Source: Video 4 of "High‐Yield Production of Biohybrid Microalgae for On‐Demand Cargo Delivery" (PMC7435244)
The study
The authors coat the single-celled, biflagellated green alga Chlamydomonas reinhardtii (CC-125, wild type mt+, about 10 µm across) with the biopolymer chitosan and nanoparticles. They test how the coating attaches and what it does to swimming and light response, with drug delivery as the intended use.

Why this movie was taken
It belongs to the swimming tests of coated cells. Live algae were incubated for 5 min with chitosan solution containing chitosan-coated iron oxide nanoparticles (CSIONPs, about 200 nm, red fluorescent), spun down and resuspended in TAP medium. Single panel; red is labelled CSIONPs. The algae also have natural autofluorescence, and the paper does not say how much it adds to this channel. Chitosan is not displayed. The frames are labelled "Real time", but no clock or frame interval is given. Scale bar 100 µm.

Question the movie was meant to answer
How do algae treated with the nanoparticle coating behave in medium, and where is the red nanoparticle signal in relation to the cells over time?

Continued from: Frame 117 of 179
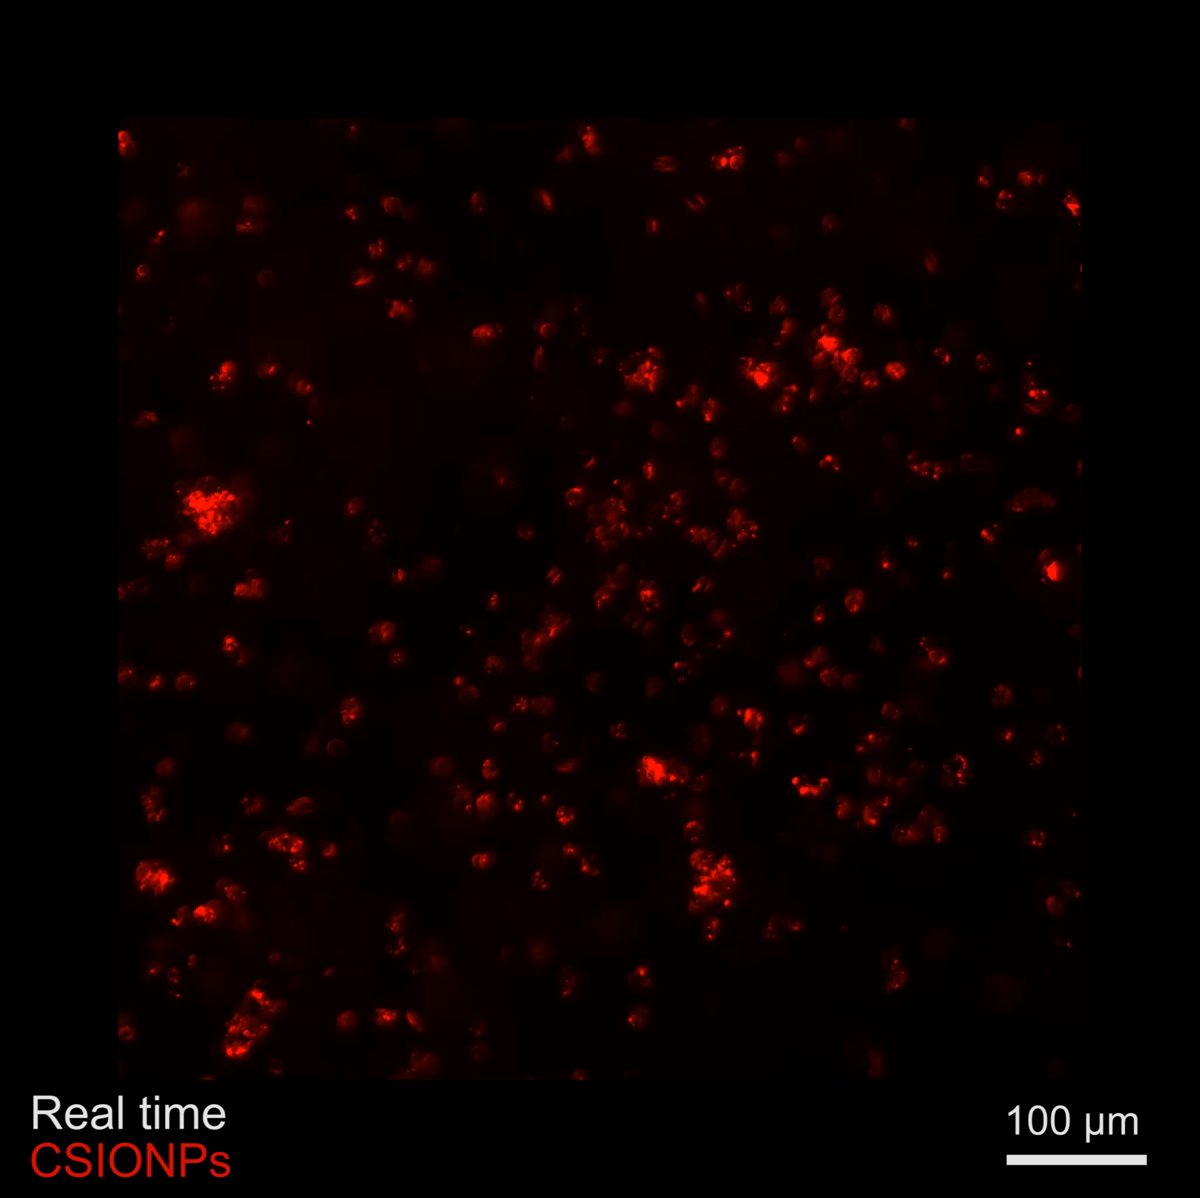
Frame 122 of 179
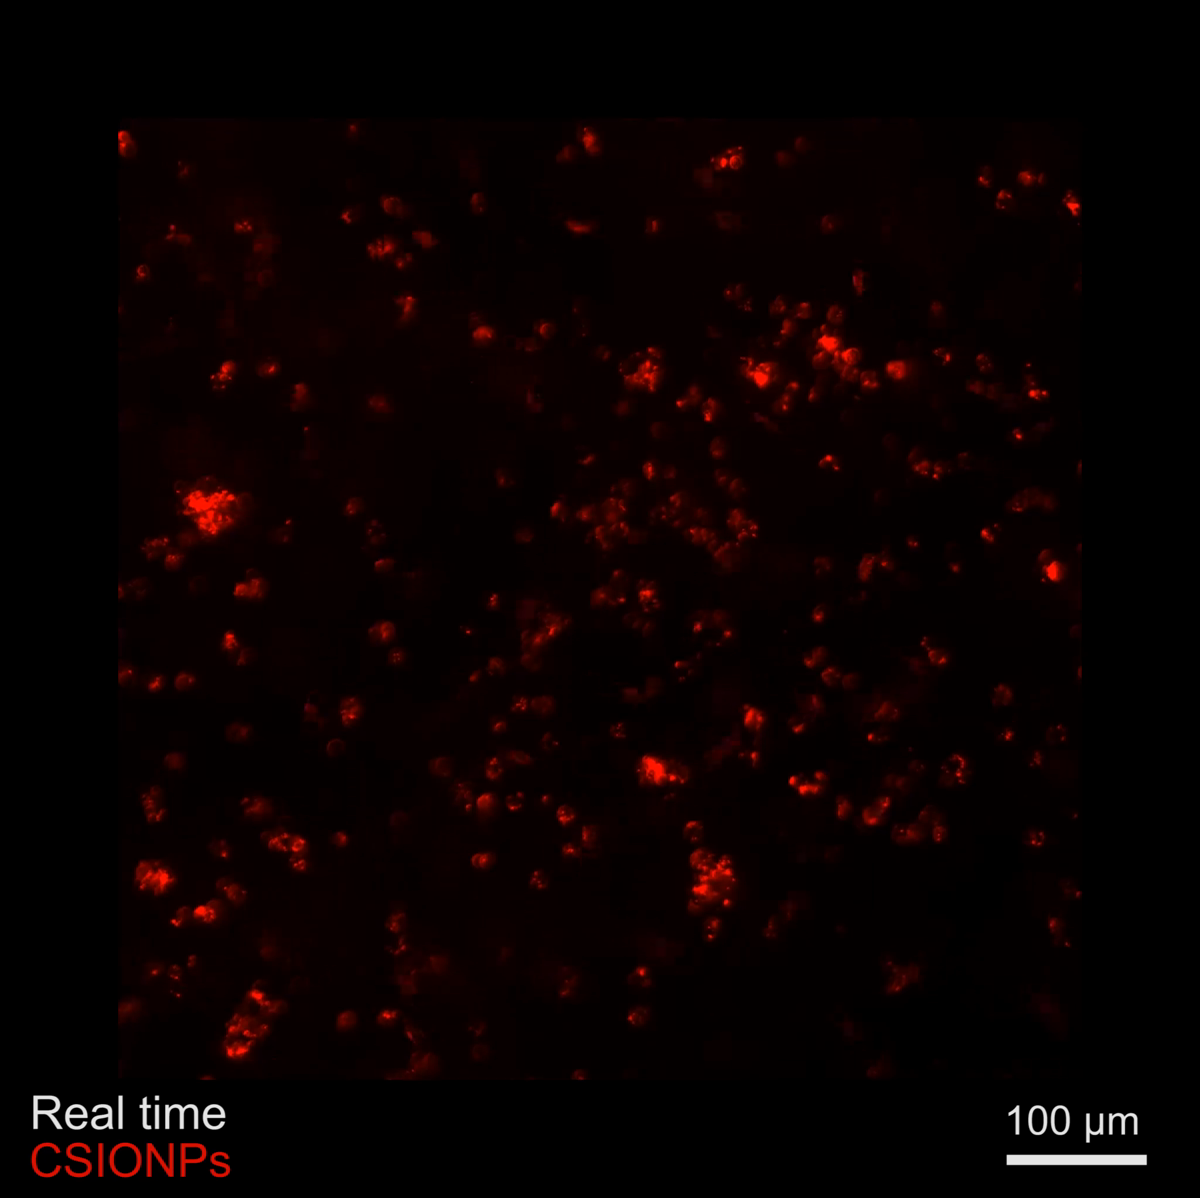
Motile algae are swimming into stationary aggregates as well as away from neighbours, so motility could help clusters grow if chitosan bridges form on contact. One cell with paired streaks travels about 26 µm in steady steps until it overlaps the edge of a central group, dimming as it arrives. Another covers a similar distance to a different spotted group and becomes a smooth glow. Both groups hold position, but the dimming leaves open that the swimmers are passing at another depth.

Another cell turns in open medium. It bends through roughly a right angle over about 35 µm, and its elongated body swings round with the path. The turn is gradual, as unequal flagellar beating would produce, although helical swimming remains possible.

A cell leaving its stationary neighbour changes from a smooth body to paired streaks, then to a dim glow over about 25 µm. Spots that appear and then fade along one path fit rotation and focus changes better than particle shedding, and no detached trail is visible. The large clusters stay fixed.

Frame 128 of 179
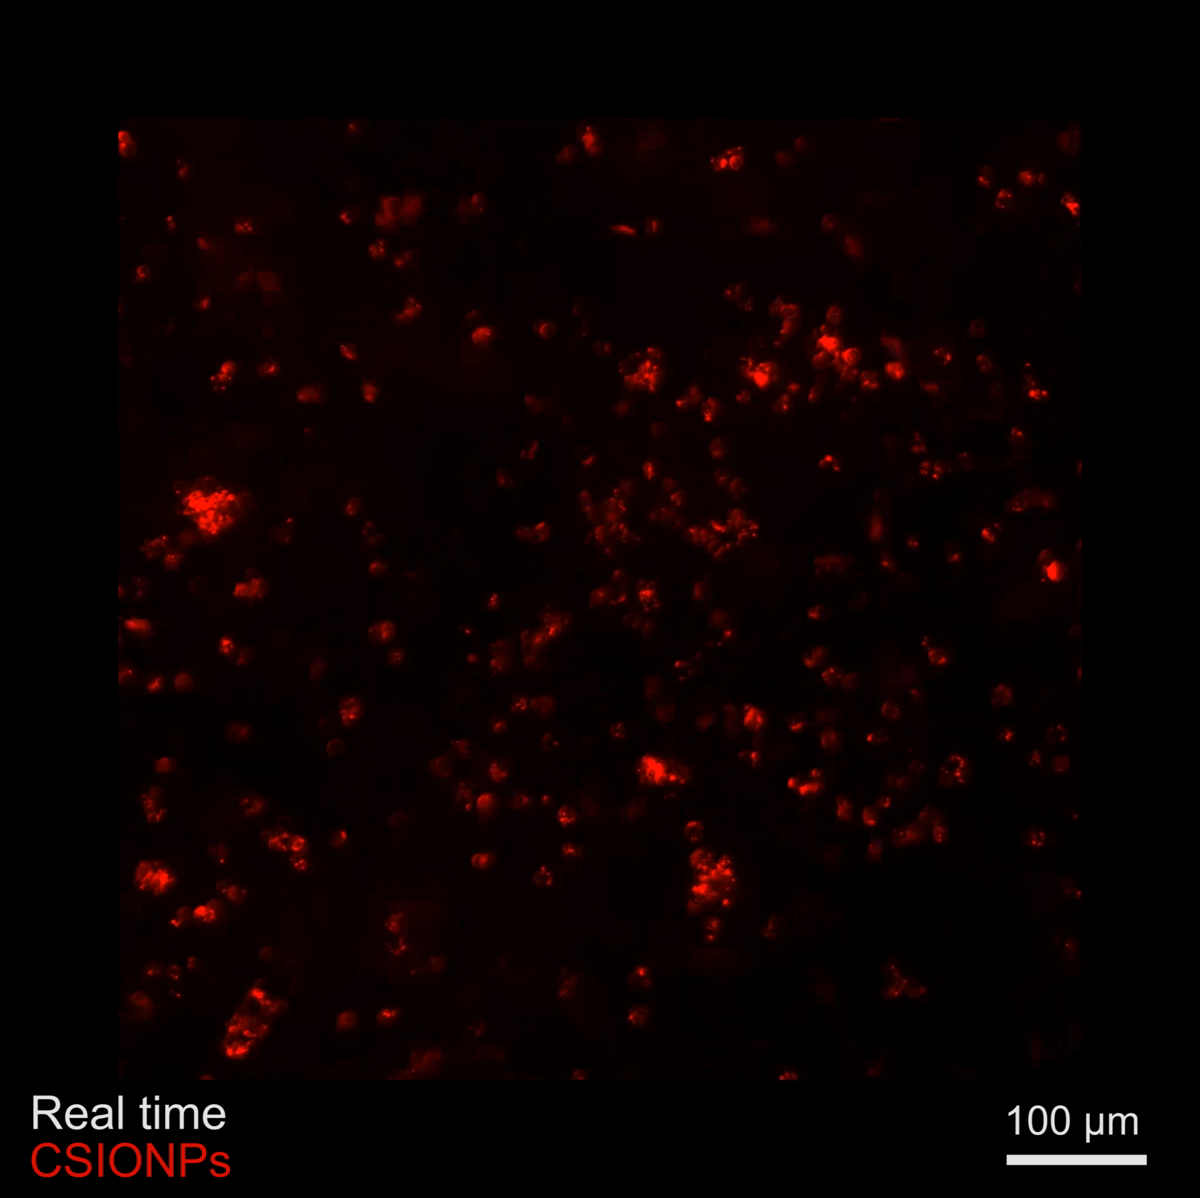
Motile algae both leave and enter aggregates, so a cell at a cluster's edge is not necessarily captured. A spotted cell at the margin of the central group creeps off slowly, then quickens over about 20 µm until it lies against a single stationary cell. A chitosan tether giving way could explain this speeding up, as could a turn into the focal plane. Meanwhile a brightly streaked cell advances about 12 µm to overlap the other side of the central group. Another swims roughly 23 µm onto a neighbour, forming a bright composite, though bonding cannot be established.

In open medium, one cell covers about 30 µm in even steps as a persistent streak, consistent with sustained flagellar beating. A faint cell sharpens into a streak over about 35 µm, while a spotted cell leaving its neighbour blurs to a smooth glow, again fitting focus changes. No detached CSIONP trail appears behind them, and the large clusters remain fixed.

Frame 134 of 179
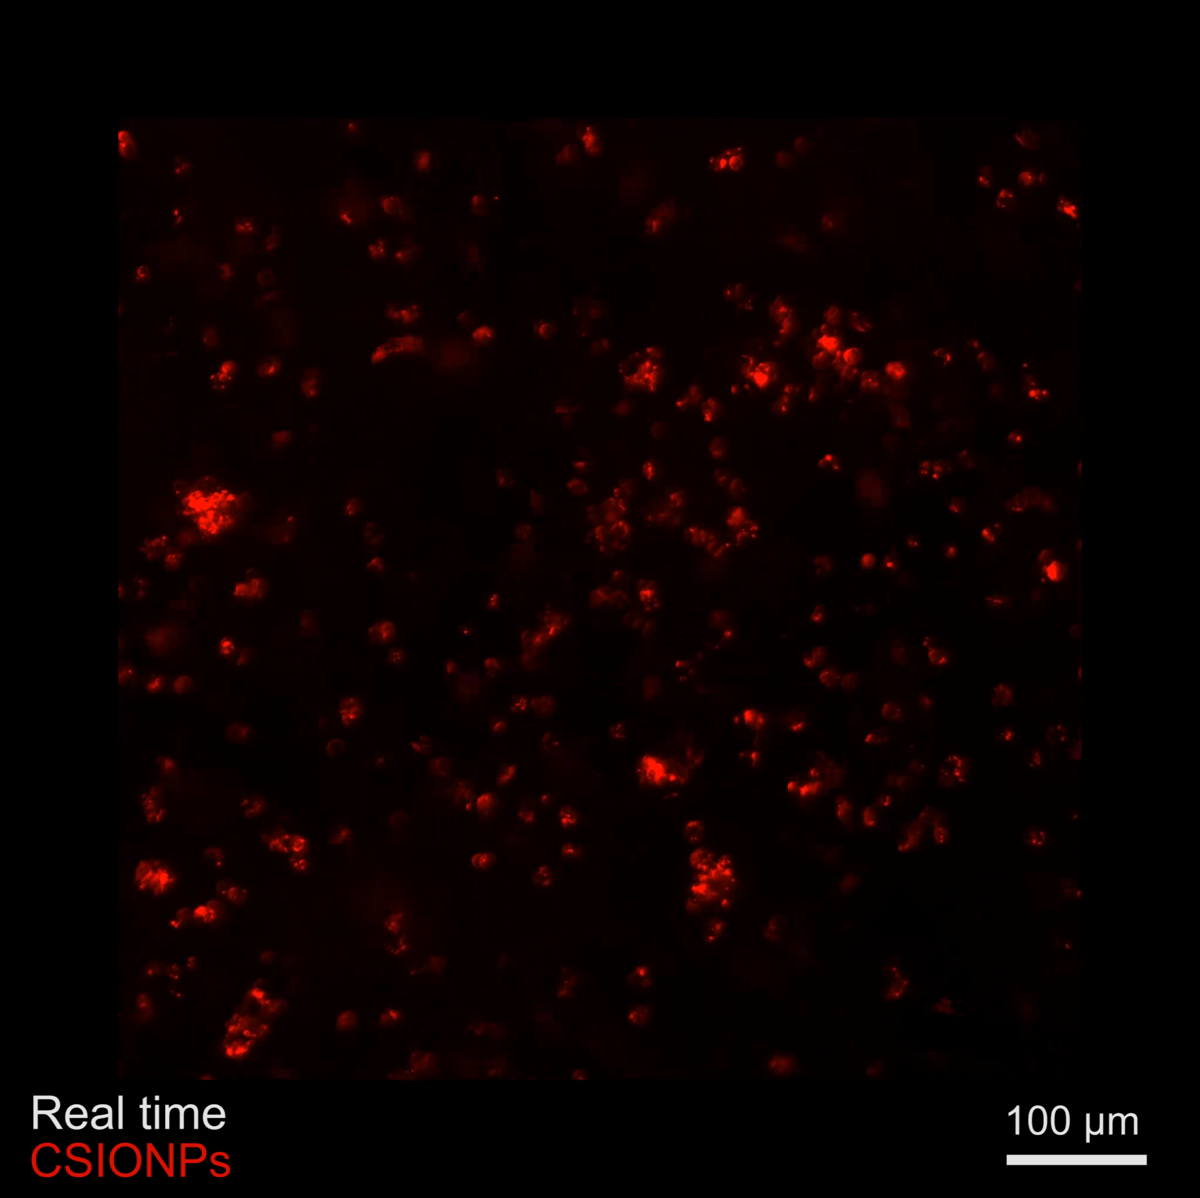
Two motile algae converge here in open medium. They begin about 35 µm apart and approach on roughly perpendicular paths. Their signals then join into one curved streak roughly 35 µm long, which shifts onward instead of stopping. One cell may be following or crossing the other, with exposure smear filling the gap. A chitosan bridge between them is possible, but they have not been together long enough to show it.

Movement in depth also continues. A spotted doublet in the medium blurs and fades with little lateral shift, while a diffuse glow sharpens into a cell over about 20 µm. A slower cell creeps about 8 µm while its smooth body turns to reveal spots, again fitting rotation of a one-sided load.

The streaked swimmer that reached the central group is probably the bright body now about 15 µm further across it, so its arrival was not immediate capture. The large clusters and the isolated point remain fixed.

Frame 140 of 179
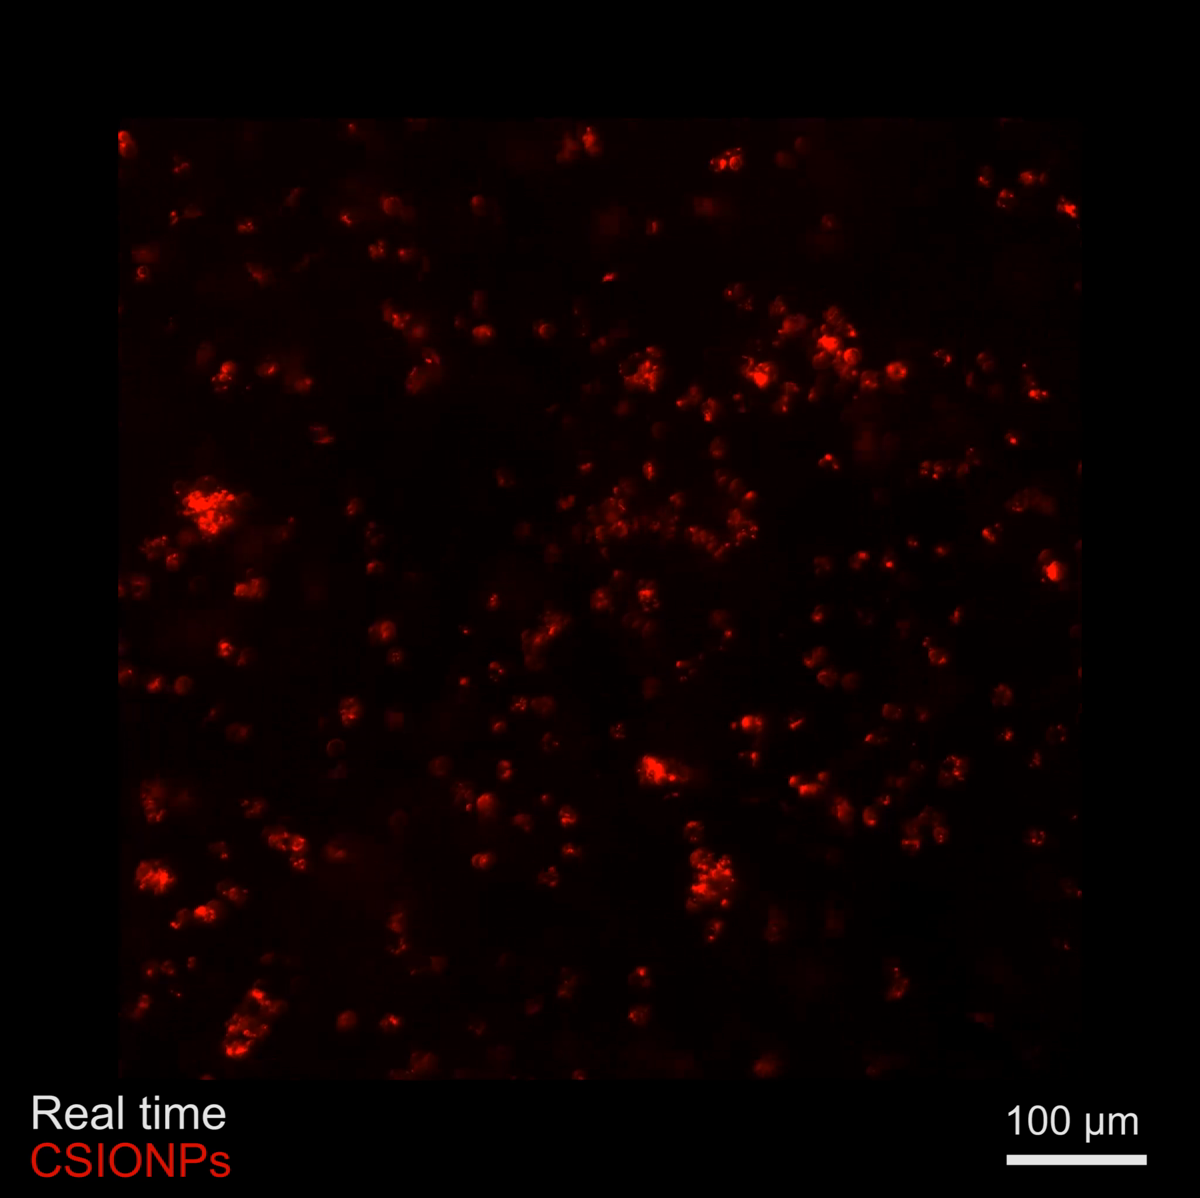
The converging algae now behave as passing swimmers rather than one lasting body, and a third cell joins the encounter. Their joined streak resolves into two bodies about 20 µm apart, then their alignment swings progressively through roughly a right angle beside a stationary pair. Meanwhile a diffuse, out-of-focus cell that had been approaching from the other side reaches them and overlaps. By the end one body blurs beside the stationary pair while the other two lie close together beyond a gap. Swimmers turning past each other at slightly different depths explain this better than a chitosan bridge.

Another cell swims about 29 µm along a nearly straight path, its smooth body becoming paired streaks with no visible signal trailing. A diffuse glow sharpens over a similar distance into a compact bright streak, again fitting entry into focus.

The streaked swimmer that had reached the V-shaped central group now emerges beyond it, having moved about 18 µm, and ends as a compact body next to other stationary cells. It crossed the group rather than being captured by it. The large clusters and isolated point remain fixed.

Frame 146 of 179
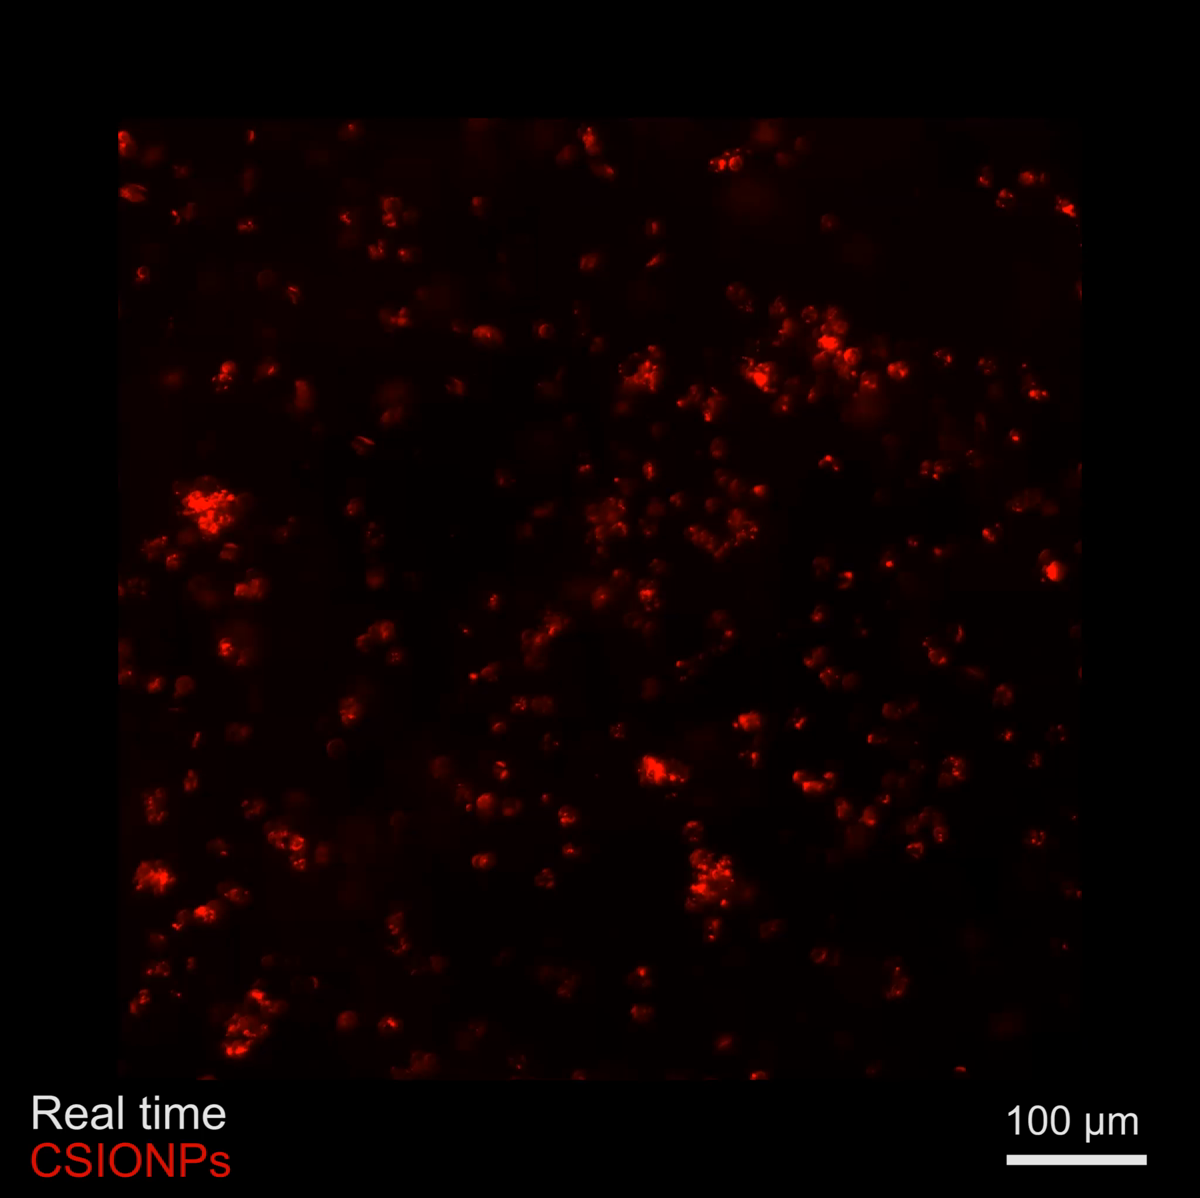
The algae continue to swim and separate after close encounters. The cells that met in open medium now part: a streaked body and a smoother one start less than about 20 µm apart, then move progressively in divergent directions until they are roughly 45 µm apart, while the third, beside the stationary pair, blurs and drifts off on another heading. Nothing held them together after contact or overlap, so any chitosan bridge was absent or too weak to resist flagellar thrust.

Another cell steers in open medium: its path of about 35 µm starts nearly straight, then bends by tens of degrees, and its streaked signal tilts with it. The gradual turn again fits unequal flagellar beating or helical swimming. A paired-streak cell advances about 30 µm in fairly even steps while its streaks change to an arc, as rotation of a patchy load would produce. A smooth body covers a similar distance and ends as a narrow streak. No detached CSIONP trail is visible behind these cells, and the large clusters and isolated point remain fixed.

